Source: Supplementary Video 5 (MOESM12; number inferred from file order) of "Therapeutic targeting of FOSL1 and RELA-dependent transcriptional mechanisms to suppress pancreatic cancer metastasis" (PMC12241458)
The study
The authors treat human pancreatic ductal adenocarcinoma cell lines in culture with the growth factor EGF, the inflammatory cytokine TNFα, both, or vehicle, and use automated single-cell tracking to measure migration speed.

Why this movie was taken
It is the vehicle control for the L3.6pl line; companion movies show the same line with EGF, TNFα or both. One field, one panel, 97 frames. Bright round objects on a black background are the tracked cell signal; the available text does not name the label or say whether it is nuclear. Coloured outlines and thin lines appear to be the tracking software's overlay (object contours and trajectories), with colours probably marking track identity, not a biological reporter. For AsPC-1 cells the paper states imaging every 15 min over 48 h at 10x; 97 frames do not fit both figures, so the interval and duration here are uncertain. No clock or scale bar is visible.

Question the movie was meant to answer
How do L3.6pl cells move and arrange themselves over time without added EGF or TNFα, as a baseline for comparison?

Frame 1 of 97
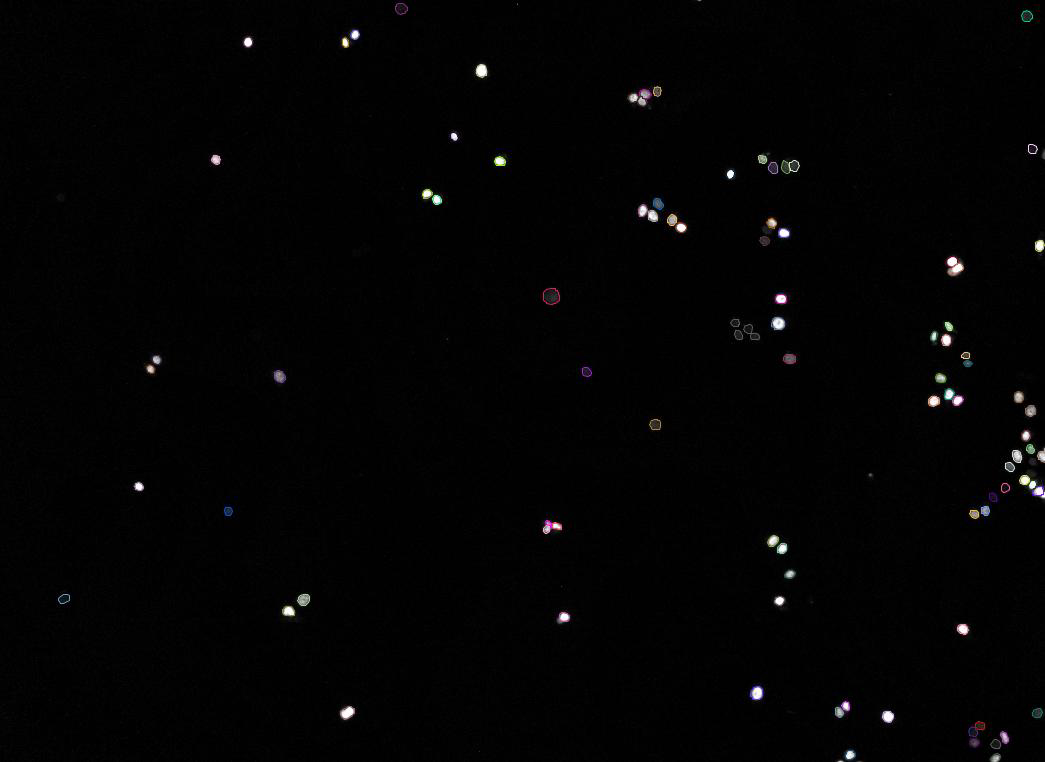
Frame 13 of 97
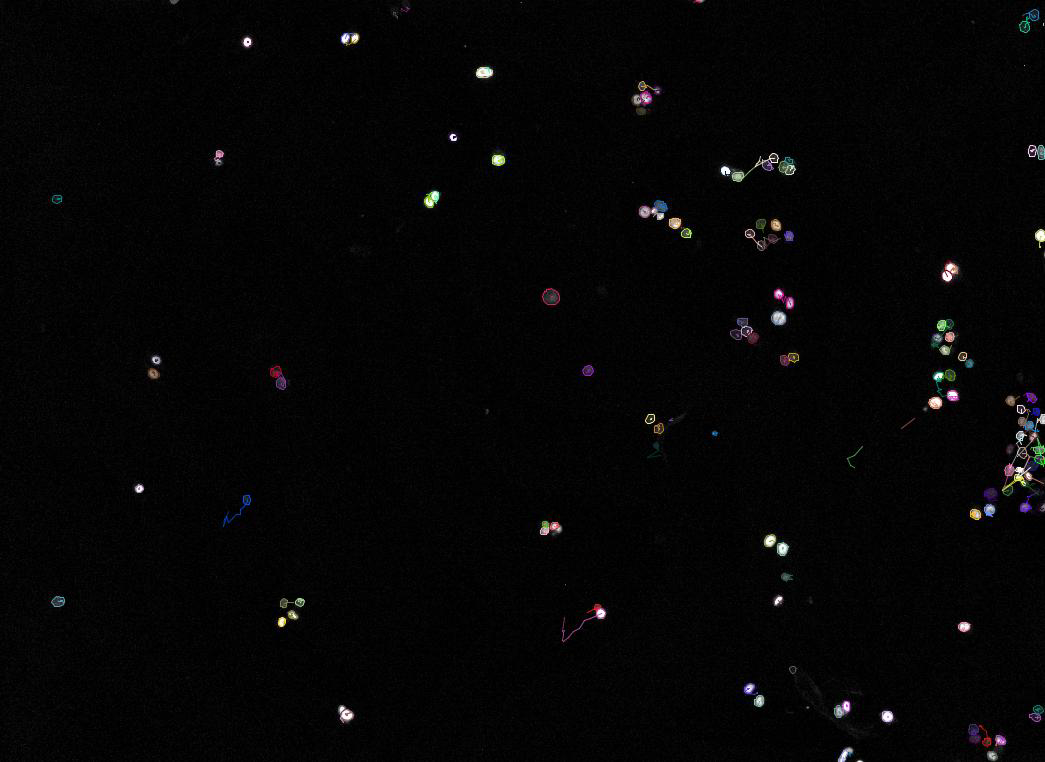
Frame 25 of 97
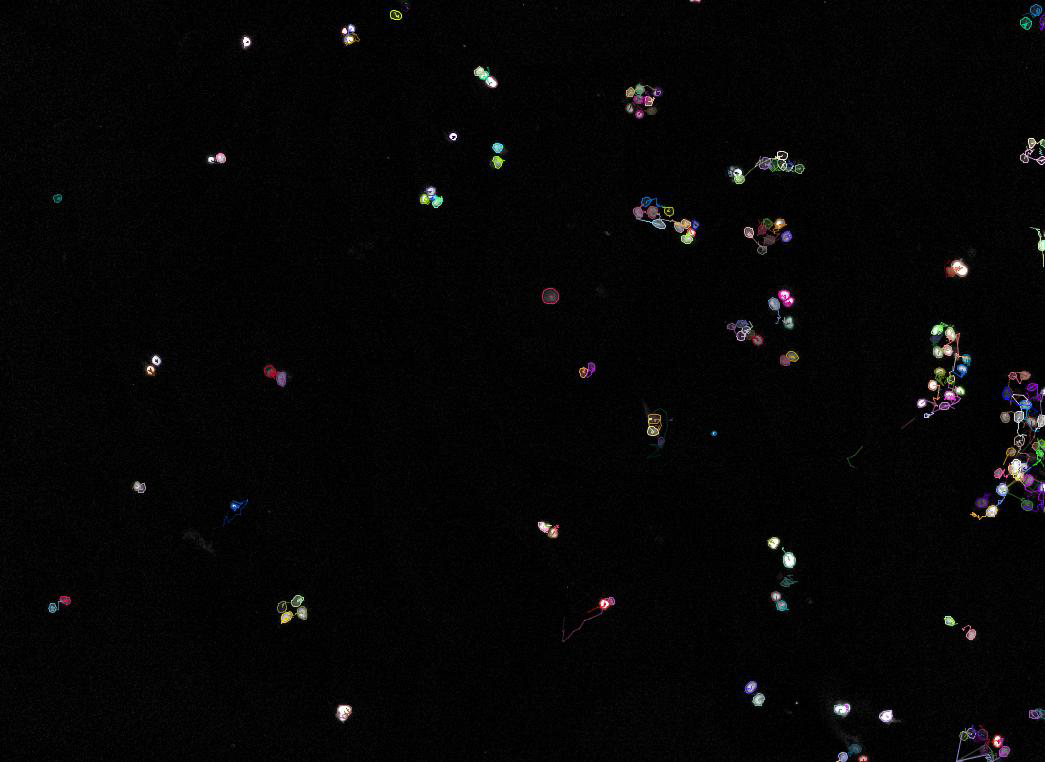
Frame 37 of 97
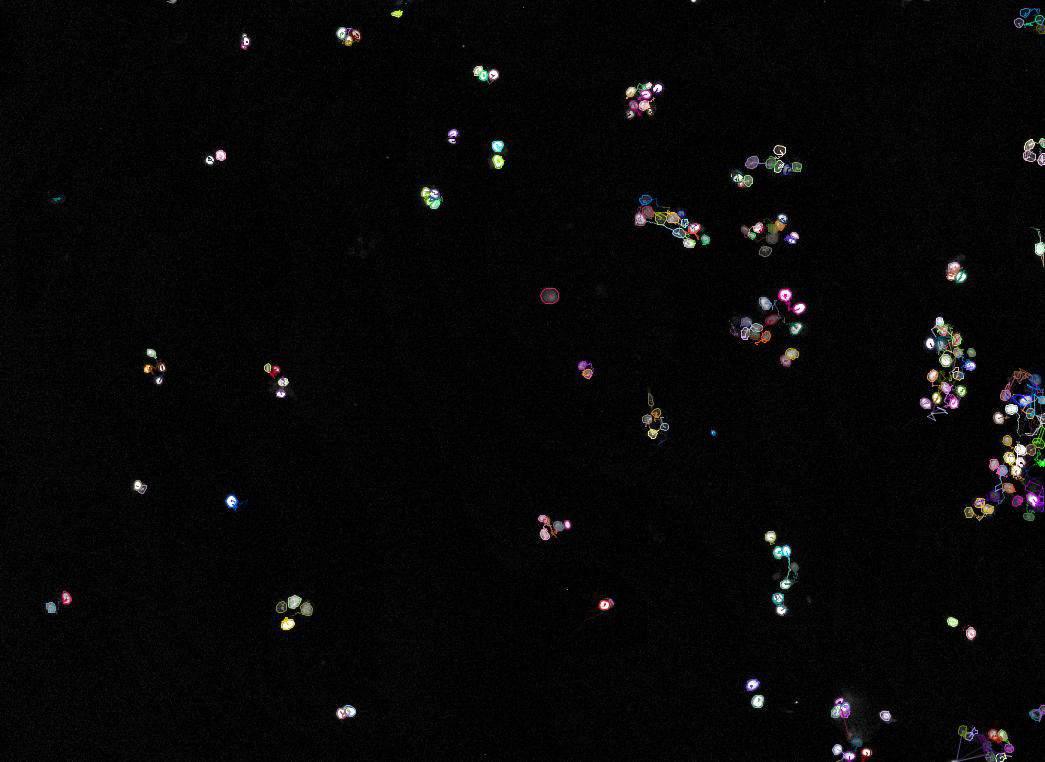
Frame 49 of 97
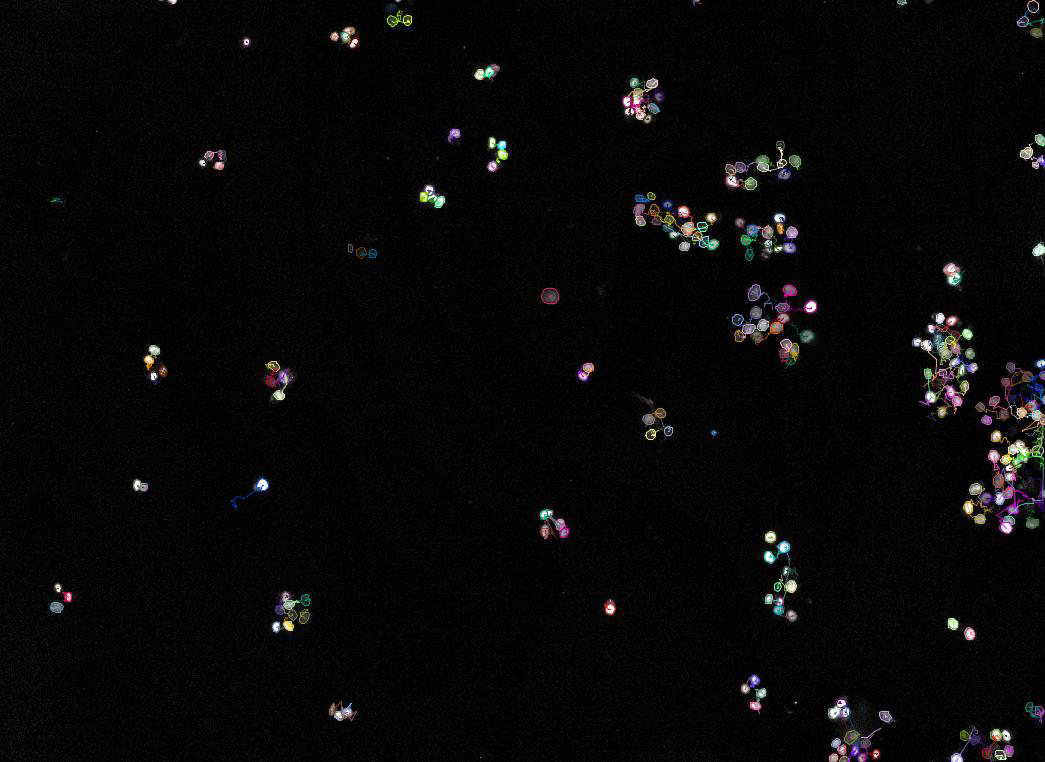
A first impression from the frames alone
Distant solitary bodies, one too small to be a typical nucleus, drift slightly back and then advance the same way over the same frames. Seen: the tiny particle first shifts slightly down and away from the crowded side. From about frame 6 it heads up and toward the crowded side, covering roughly eight nuclear diameters by frame 13. Its track is broken into two pieces, so identity is likely but not certain. The bright doublet also moves down until about frame 6, then up and across in the same general direction. The dim wanderer makes a smaller displacement of similar orientation. Clusters and a fixed speck that is present from about frame 6 stay put, so whole-field shift is unlikely. Inference: a shared turn by unconnected bodies, including one probably too small to crawl, points to medium flow (for example thermal convection after the plate is loaded) rather than autonomous migration. If so, part of the measured baseline speed is passive.

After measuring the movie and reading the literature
Loose specks and cells drift past still colonies
In this control movie two specks, a floating fibre and two loosely held cells move up and to the right while attached colonies stay still, so a few of the tracks drawn as cell migration are probably passive drift in the medium, although the three objects first named do not turn at the same time.

The strongest form of the finding, that three distant bodies turn together, is not supported. The speck and the dim cell reverse at frame 2, the bright body at frame 7. Once the first step is left out, only one of six object pairs correlates (speck and bright body, r=0.50, p=0.007).

What remains is real. All three named bodies jump 13-23 px down between frames 1 and 2 and later travel up-right at 31-44 degrees. A fourth object that shifted in frame 1-2 went the other way. Attached nuclei do not share the motion: their median step is 0 px in 24 of 24 frame pairs.

Passive carriage is the best reading for most of it. A second speck and a dim fibre, neither likely to crawl, also move up-right in these frames, and the fibre then lodges at a cell pair. That makes five of five followed objects. The bright body's companion changes side, the body stalls near frame 15, and it breaks loose by frame 84 and runs up-right into a cluster. This suits a loosely held body in a current. The dim cell is less clear: it wanders, and goes back left from frame 14.

In the companion movies, 23 of 24 isolated long tracks in frames 1-30 head rightward; AsPC-1 vehicle gave one of two. Across all six movies, small objects did so in 15 of 15 tracks and moved a median 14.4 px per frame, against 5.6 for larger ones. Cropped frames confirmed a sample as real objects. Three things weaken this. The fibre supplies two of the 15 tracks. The tracker missed all three named bodies. An earlier tracker, which included colonies and later frames, found mixed directions in crowded wells and a leftward tendency with TNFa. The similar heading is therefore seen only for isolated objects in early frames, and is not established as a lasting flow.

No cause was tested. Convection, well circulation and disturbance after dosing remain open, and there is no brightfield, bead or cell-free control.

The source paper plots isolated straight tracks in Fig. S2E without comment, and its text mentions no floating objects or passive motion. The methods read show drift correction, StarDist and TrackMate, but part was unreadable, so a filter may exist. The nearest paper opened tracks cells in a deliberate flow with the same software.

This is a modest quality-control point: a few tracks in a migration assay are probably drift. I did not measure any effect on reported speeds.

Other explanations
A. Autonomous migration: 25% for the bright body, 45% for the dim cell. For: nuclear dye in both, dim cell wanders and reverses, turns not shared. Against: heading shared with specks and fibre, no fixed front in the bright body. 
B. Stage drift or the authors' drift correction: <2%; median nuclear step 0 px in 24 of 24 pairs. 
C. Overlay or linking error: <2% for the movement itself; blobs are seen without outlines. The split in the particle's track is a linking failure. 
D. Rolling down a tilted plate: 7%. For: similar heading in many wells. Against: specks outrun cells, and all three bodies first moved downward in the image. 
E. One-off disturbance in frame 1-2 followed by a separate steady flow: about 60%, compatible with the best explanation; untested.

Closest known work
Nearest opened: PMC7670479 (passages read), StarDist+TrackMate pipeline, which tracks adherent migrating cells and, separately, AsPC-1 cells flowing in a microfluidic chamber. Same: one pipeline follows passive and active cells. Different: the flow there is deliberate. Left as new: only this instance of apparently unintended drift in a migration assay. 
PMC12241458 (source, opened). 
PMC3118187 (not opened; abstract), a chemotaxis chamber; relevance unverified. 
Drift of loose material in open wells is familiar to live-imaging users as recalled knowledge, not tested. Seven searches gave no report of it for this assay, but many hits were heat-transfer papers, so absence means little.

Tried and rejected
Common turn: rejected (frames 2, 2 and 7). Whole-field drift: rejected. Fibre-node tracking in a check failed (low contrast); the fibre's direction rests on a check and on viewing. First all-object tracker: dominated by colony cells, missed the particle and bright body, and gave mixed directions, reported above. Second tracker: missed all three named bodies; my first draft wrongly said that it recovered the bright body. Second-speck points after frame 15 discarded as lost. Effect on published speeds: not computed.

